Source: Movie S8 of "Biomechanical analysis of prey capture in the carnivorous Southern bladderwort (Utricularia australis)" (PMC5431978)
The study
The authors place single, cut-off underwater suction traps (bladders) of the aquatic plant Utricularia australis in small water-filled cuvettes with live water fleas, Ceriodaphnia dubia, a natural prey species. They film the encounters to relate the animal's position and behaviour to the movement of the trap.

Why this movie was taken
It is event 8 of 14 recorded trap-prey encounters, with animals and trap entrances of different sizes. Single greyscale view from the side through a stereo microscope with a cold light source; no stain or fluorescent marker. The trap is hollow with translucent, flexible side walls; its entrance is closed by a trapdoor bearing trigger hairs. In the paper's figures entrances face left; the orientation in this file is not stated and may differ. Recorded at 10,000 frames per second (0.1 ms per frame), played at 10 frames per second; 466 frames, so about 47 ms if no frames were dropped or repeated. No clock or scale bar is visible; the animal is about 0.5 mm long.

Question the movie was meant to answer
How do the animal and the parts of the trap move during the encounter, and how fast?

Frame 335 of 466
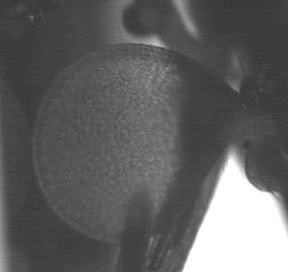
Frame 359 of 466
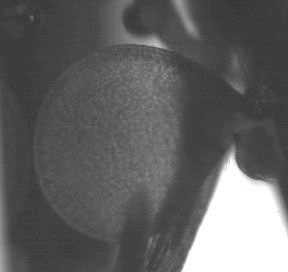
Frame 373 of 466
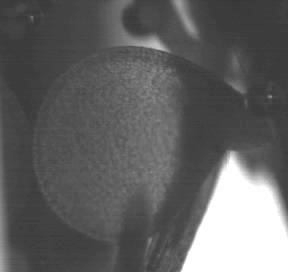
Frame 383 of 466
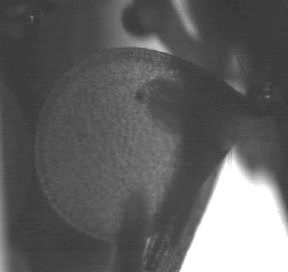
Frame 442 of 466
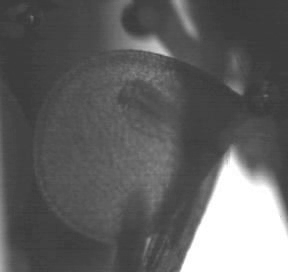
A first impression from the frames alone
The trap refills in two steps, pausing about 1 ms while the prey is in the mouth. Seen (from my notes): the upper margin sinks in two steps of similar size (about 1.7 ms and 0.9 ms), separated by a near-pause of about 1 ms. During the pause the animal is hidden in the entrance, and the second step is faster and starts as the head appears in the lumen. Known: the recoiling walls drive the inflow, and water fleas of this species are thought able to block small entrances. Inference: the animal plugged the mouth, leaving a large part of the elastic energy unspent, and that reserve then forced it through. If so, the trap has spare stroke to clear a stuck animal. Alternatives are a two-stage recoil of the walls or whole-trap rocking that mimics a pause.

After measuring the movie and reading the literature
Trap refills in two steps around stuck prey
In one filmed capture, of a water flea almost as wide as the bladderwort's mouth, the trap's recoil slowed for about 1 ms while the flea was in the entrance and resumed faster as its head came out inside; the flea probably corked the mouth, but the six other captures examined did not clearly repeat it.

No film here shows this trap firing without prey, and none shows its volume. The cause of the two-step refill is therefore untested, and the claim below concerns one event.

A bladderwort trap works like a squeezed bulb: the door opens, elastic walls recoil and water rushes in. A cork in the mouth should slow the refill. In event 8 the upper edge of the trap sinks 3.1 px in 1.6 ms, creeps for about 1.1 ms, then sinks 3.4 px in 0.9 ms. The creep is a quarter of the first rate and an eighth of the second, and these differences are many times the measured noise. Subtracting translation and rotation of the whole trap makes the slow phase shallower, half to a third of the first rate, but does not remove it. It is a slowing, not a stop. Outline shape, wall texture contrast and a double forward lurch also show two stages, though they disagree on when the first ends.

The prey's timing suits a cork: the eye reaches the mouth at 360-362, the body slides through during the slow phase, and the head appears inside at 379-380, when fast recoil resumes. The source paper rates this the tightest fit of 14 events (0.94), notes the temporary blockage and plots the prey's slow then fast entry. It does not report or plot the wall in the text and figures viewed.

The other movies do not confirm the cause. Of six measured, none repeats it clearly. Event 3 (0.78) first seemed to, with wall strain flat while the prey filled the mouth. Remeasured in a prey-free patch the strain only slowed by a fifth to a third, other patches did not slow, and the outline slowed before the plug. In event 12 (0.78) the plateau begins before the prey arrives. Event 10 dips to half speed at a ratio of 0.51, where the paper calls capture smooth. Event 11 slows mildly; event 4 halves its outline speed as small prey enters but has no clear stall and restart; event 6 is unreadable. A pulsed recoil of the walls themselves therefore remains a serious rival.

I hold blockage as the likeliest cause in event 8, at 60%. A retained energy reserve, and spare stroke for clearing stuck prey, are not shown: side-view outline is not volume, which follows trap width. Keyword searches found no other account of a stalled recoil, though they cannot show that none exists. Given the known blockage, a slowed refill would be unsurprising. The decisive test is top-view width against time in the same trap, with and without oversized prey.

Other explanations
1. Two-stage or pulsed recoil of the walls, independent of the plug. For: S12 plateau precedes the plug; S10 dips at a small ratio; S3 outline slows early. Against: in S8 slow phase and release line up with the prey. About 25%; cannot be excluded without prey-free firings. 
2. Whole-trap rocking mimics the pause. For: the trap lurches and rotates 0.5-1 degree, and rigid subtraction makes the pause shallower. Against: the slow phase survives three fits; the second lurch exceeds the first, unlike free decay (inference). About 8%. 
3. The door, a bubble or another entrance structure restricts flow rather than the animal. A glint near the mouth jumps at 369-370, unexplained; the paper scores the door as maximally open for 3 ms. About 5%. 
4. Codec or frame artefact: no duplicates, smooth motion in several edge sectors. About 2%.

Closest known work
Nearest: PMC5431978 (opened, source paper). Same: temporary blockage in this very event, prey slow then fast, suction succeeds anyway. Left as new: the wall's slow phase and second recoil step, and a second lurch, in 1 event. 
PMC3103537 (opened, keyword passages): elasticity and spontaneous firing; width proportional to volume; no blocked mouth in the passages seen. PMC5608911 (opened, keyword passages): wall relaxation and door types in 19 species; no prey blockage in matches. PMC4717191 (opened, keyword search without match). PMC7240303, PMC8443865 (openings only): animal suction feeding, different system.

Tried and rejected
S3 as a clear repeat: rejected after a check (see best explanation). Dense texture flow with affine strain: unreliable in S8, S12, S6, late S4. Lower-margin kymograph in S8: too noisy. Lumen brightness in S8: no step. Outline as volume proxy in S12, S10, S4: overshoots and returns. S11 air bubble as a flow meter: stretches, rounds up and is deformed again as prey enters, but the rounding starts before the plug. S3 second lurch: only a small bump at 34-35 (1.9 to 2.1 px), so the double lurch is clear in S8 alone. S10 frame viewing failed, so prey timing there is not established. S7 (air-filled) not analysed.

